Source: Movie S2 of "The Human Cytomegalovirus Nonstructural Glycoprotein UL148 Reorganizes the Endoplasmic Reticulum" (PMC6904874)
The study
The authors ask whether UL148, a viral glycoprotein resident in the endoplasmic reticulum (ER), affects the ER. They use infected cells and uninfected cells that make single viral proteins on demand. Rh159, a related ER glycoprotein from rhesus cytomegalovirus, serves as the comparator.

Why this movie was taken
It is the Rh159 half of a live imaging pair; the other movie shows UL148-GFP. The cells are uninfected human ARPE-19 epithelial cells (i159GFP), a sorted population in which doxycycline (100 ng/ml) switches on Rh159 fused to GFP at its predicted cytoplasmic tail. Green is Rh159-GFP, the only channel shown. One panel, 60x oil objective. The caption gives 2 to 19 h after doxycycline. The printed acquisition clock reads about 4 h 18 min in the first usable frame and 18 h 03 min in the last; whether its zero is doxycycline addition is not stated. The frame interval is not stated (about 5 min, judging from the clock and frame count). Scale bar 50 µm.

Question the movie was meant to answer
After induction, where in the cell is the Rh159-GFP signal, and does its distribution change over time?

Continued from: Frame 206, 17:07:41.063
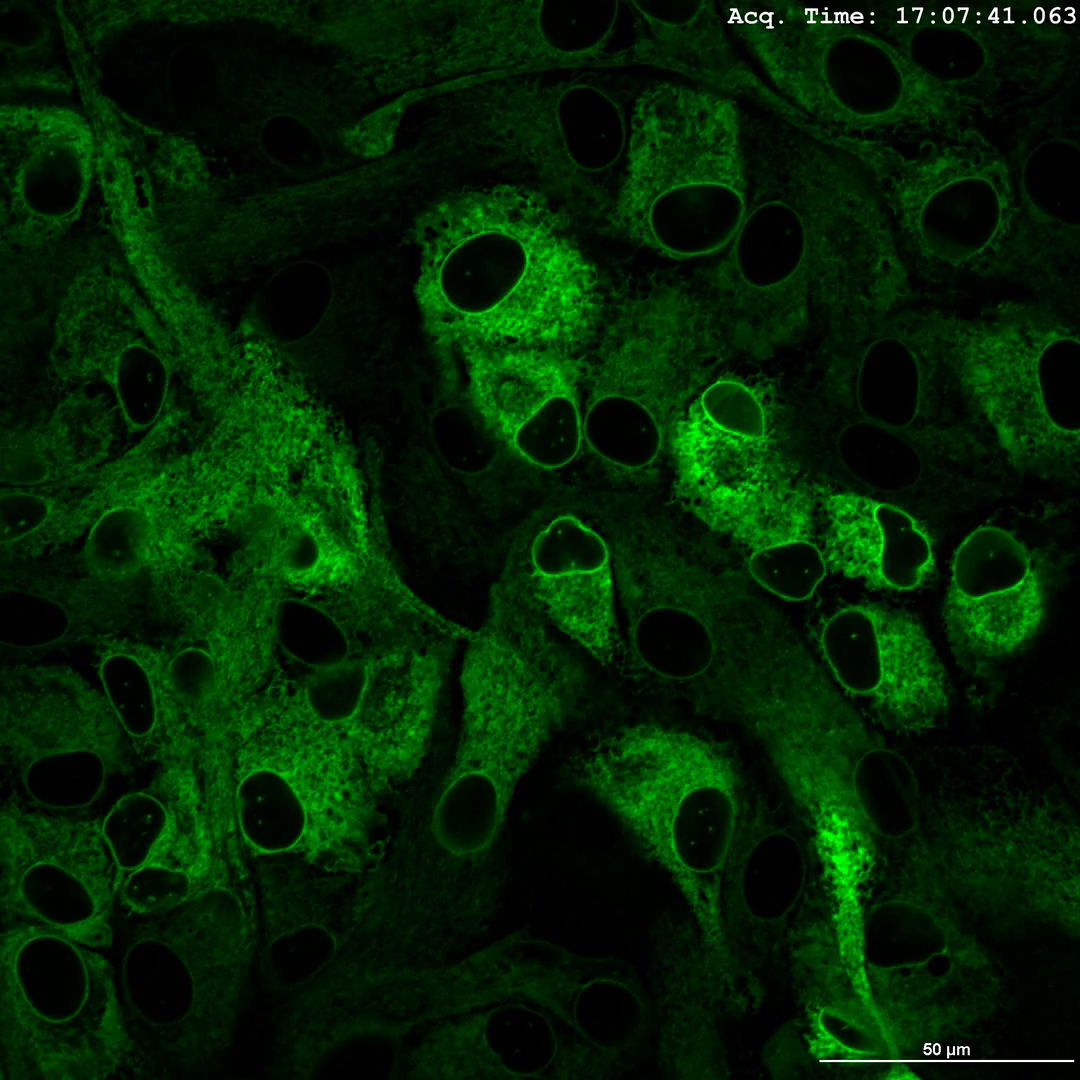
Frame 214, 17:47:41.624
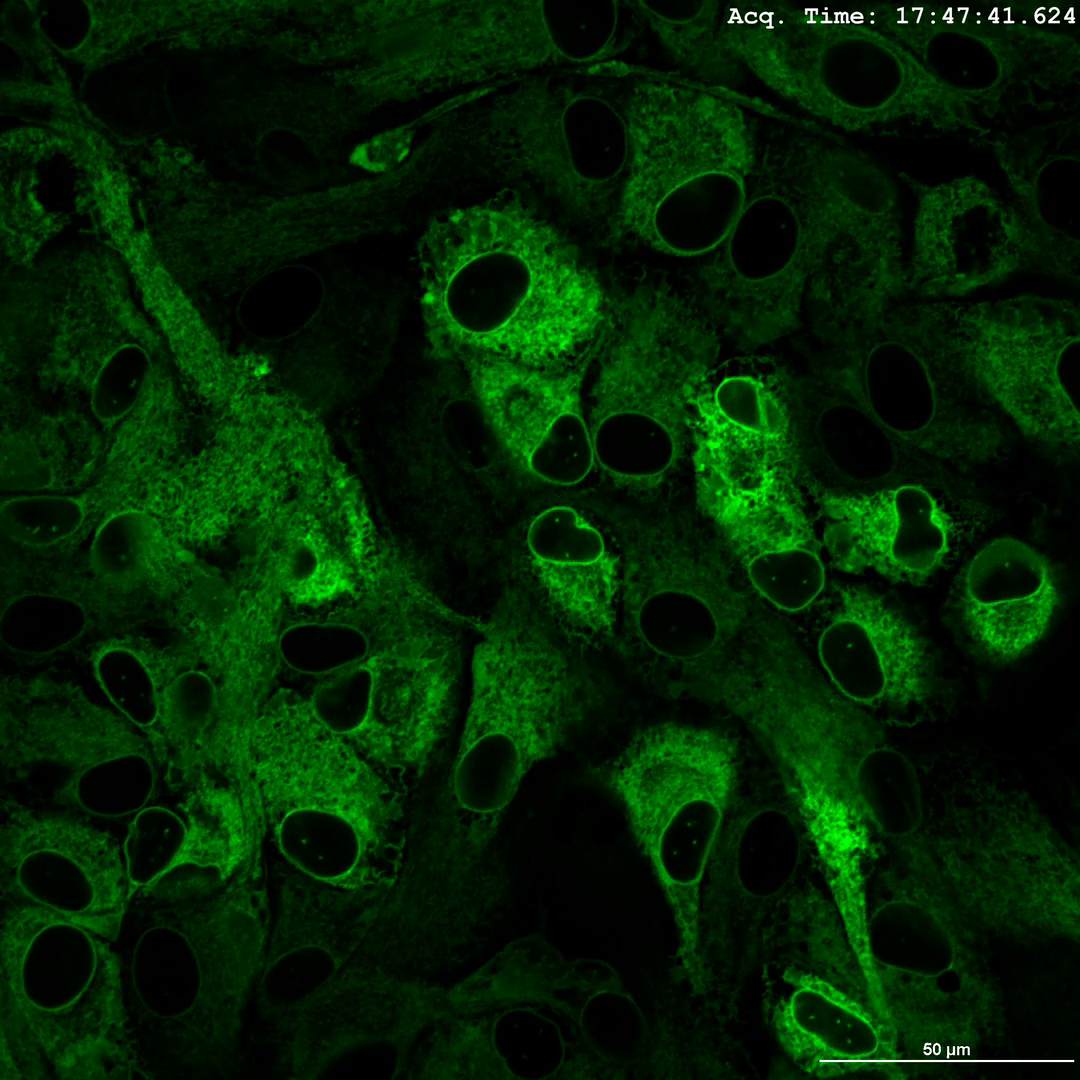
Two more cells appear to be entering mitosis, and their Rh159-GFP again follows the ER. The cell near the upper left edge goes first: its nuclear rim is complete at 17:22 but fragmented by 17:27. In the upper right cell, a sharp line cuts into a nucleus with an intact rim at 17:22; the rim indents by 17:27, is partly open at 17:32 and is gone by 17:37. By 17:47 both cells hold a ragged dark area, presumably chromosomes and spindle, surrounded by meshwork, which fits envelope breakdown, but neither has visibly divided. The line just before breakdown repeats the folds seen in several cells that divided earlier.

In the brightest central cell, the round dim area regains a clearer edge, supporting the view that the optical section had shifted. A line now separates a darker part of its nucleus from a hazier part, probably an envelope fold or overlapping lobe.

The lobed nucleus at the right resolves its many bulges into a peanut shape with a deep waist. Its rim remains intact, so crumpling has not led to breakdown. Its cytoplasm narrows and its ER strands coarsen, which crowding could explain. The other interphase cells still show continuous rims and reticular ER, without general clustering. Total Rh159-GFP signal in the field has barely changed since about 16:57, so synthesis may now be balanced by turnover or bleaching.

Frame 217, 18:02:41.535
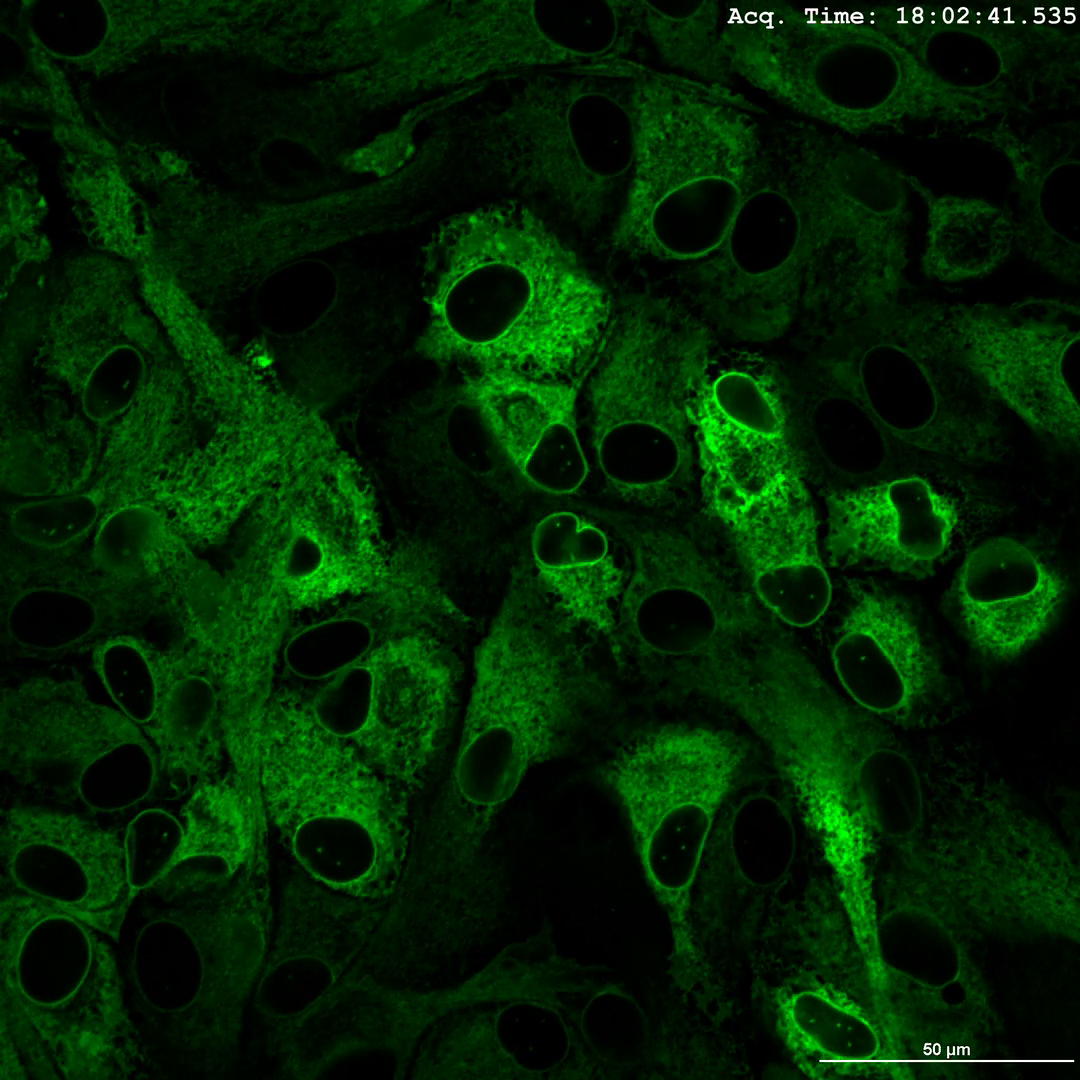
Rh159-GFP ends the movie where it began, in the nuclear envelope and ER network, but at much higher levels in many cells. Even the brightest cells keep reticular ER after about 14 h of imaging, so accumulation alone does not drive general clustering here, though a few bright clumps remain at cell margins.

The upper right mitotic cell narrows its dark chromosome area to a ragged band by 17:57, as a metaphase plate seen edge-on would look, and at 18:02 it is a compact, rounded cell with ER meshwork reaching across that area. In the earlier divisions the same filling-in came about 5 min before two daughters appeared, so this cell is probably entering anaphase, although a shift of the optical section could look alike. The cell near the upper left edge retracts from its neighbours, leaving ER-containing fragments, as expected of mitotic rounding. Neither visibly divides before recording ends.

In the brightest central cell, the intranuclear line shifts to the margin and vanishes, leaving one smooth rim, as expected for a fold or overlapping lobe. The small central daughter's notch deepens into a cleft while its envelope stays continuous, so cytoskeletal forces are probably still reshaping it.

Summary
In these uninfected epithelial cells, doxycycline drives synthesis of Rh159-GFP, which behaves like an ER-resident membrane protein. New protein probably enters at the ER and spreads through its connected nuclear envelope, sheets and tubules. At 4:17 most expressing cells show faint haze and thin nuclear rims. By 7:47 many have complete rims and a fine meshwork, and by 9:32 tubules are resolved at a cell margin. Field signal rises about twentyfold to roughly 17:00, probably because synthesis exceeds turnover, then stays level to 18:02. Expression stays very uneven between cells.

Cells divide despite expression. In six cells the nuclear rim is lost and two daughters appear about 30–40 min later: around 6:37–7:17, 9:57–10:27, 11:02–11:37, 11:27–11:57, 13:12–13:52 and 13:32–14:07. Rh159-GFP stays in mitotic meshwork, then outlines the daughter nuclei. Two further cells lose their rims at about 17:27 and 17:37 but have not visibly divided by the end, though one may be entering anaphase. Local coarsening and edge clumps mostly follow contraction, retraction or division and often disperse.

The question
Rh159-GFP lies in nuclear rims and a reticular cytoplasmic network, the pattern expected of ER, and leaves nuclear interiors largely dark. Its amount rises, but its interphase distribution does not fundamentally change: compare 4:17, 11:17, 16:32 and 18:02. The exception is mitosis, when rims disappear and reform (13:57 shows curled new envelopes). No progressive, general gathering into large deposits occurs, even in the brightest cells, although a few clumps remain at margins at 18:02. Scattered puncta in dim cells predate the ER signal and are probably autofluorescent. In the companion UL148-GFP movie, by contrast, many cells fill with round bright deposits over the same clock hours, including cells of moderate brightness; its signal is stronger overall, so expression is not matched.

The movie answers the distribution question clearly at this resolution. ER identity here is inferred from shape, because there is no second marker, though earlier work places Rh159 in the ER (PMC5006984). One optical section could miss small or out-of-plane structures, and the clock's zero is unstated.

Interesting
1. Several cells have a round, ER-poor area beside the nucleus, sometimes ringed (brightest central cell; 11:17, 16:32, 18:02). It probably marks the Golgi–centrosome region, though a vacuole or inclusion is possible. Moderate confidence. Live Golgi and centrosome markers, with z-stacks, would test this.

2. Many nuclei contain Rh159-GFP points. In daughters at the lower edge (7:47–8:32) and lower right (11:52–12:07), curved or branching intranuclear strands shrink to lasting points inside intact rims. Membrane trapped during envelope reassembly is therefore the likeliest origin, with moderate confidence, although some points elsewhere could be invaginations seen end-on. UL148-GFP cells also show such points, so they are not special to Rh159. Lamin and chromatin labels, z-stacks and electron microscopy, with a GFP-tagged ER control, would test this.

3. Internal lines appeared in five of the six nuclei that then divided, and in the upper right nucleus at 17:22, 15 min before its rim was gone. Inward envelope deformation before breakdown is known from other cells (PMC10338514). Lines also come and go in the brightest central nucleus, which does not divide, so they are not a sure sign. Other nuclei become lobed or cleft while keeping a rim (right-hand nucleus; central daughter at 18:02). The shape changes are clear, but their cause is not: cytoskeletal force, crowding or Rh159 overexpression could contribute. Comparing uninduced cells with nuclei labelled, varying the doxycycline dose and perturbing actin or microtubules would test this.

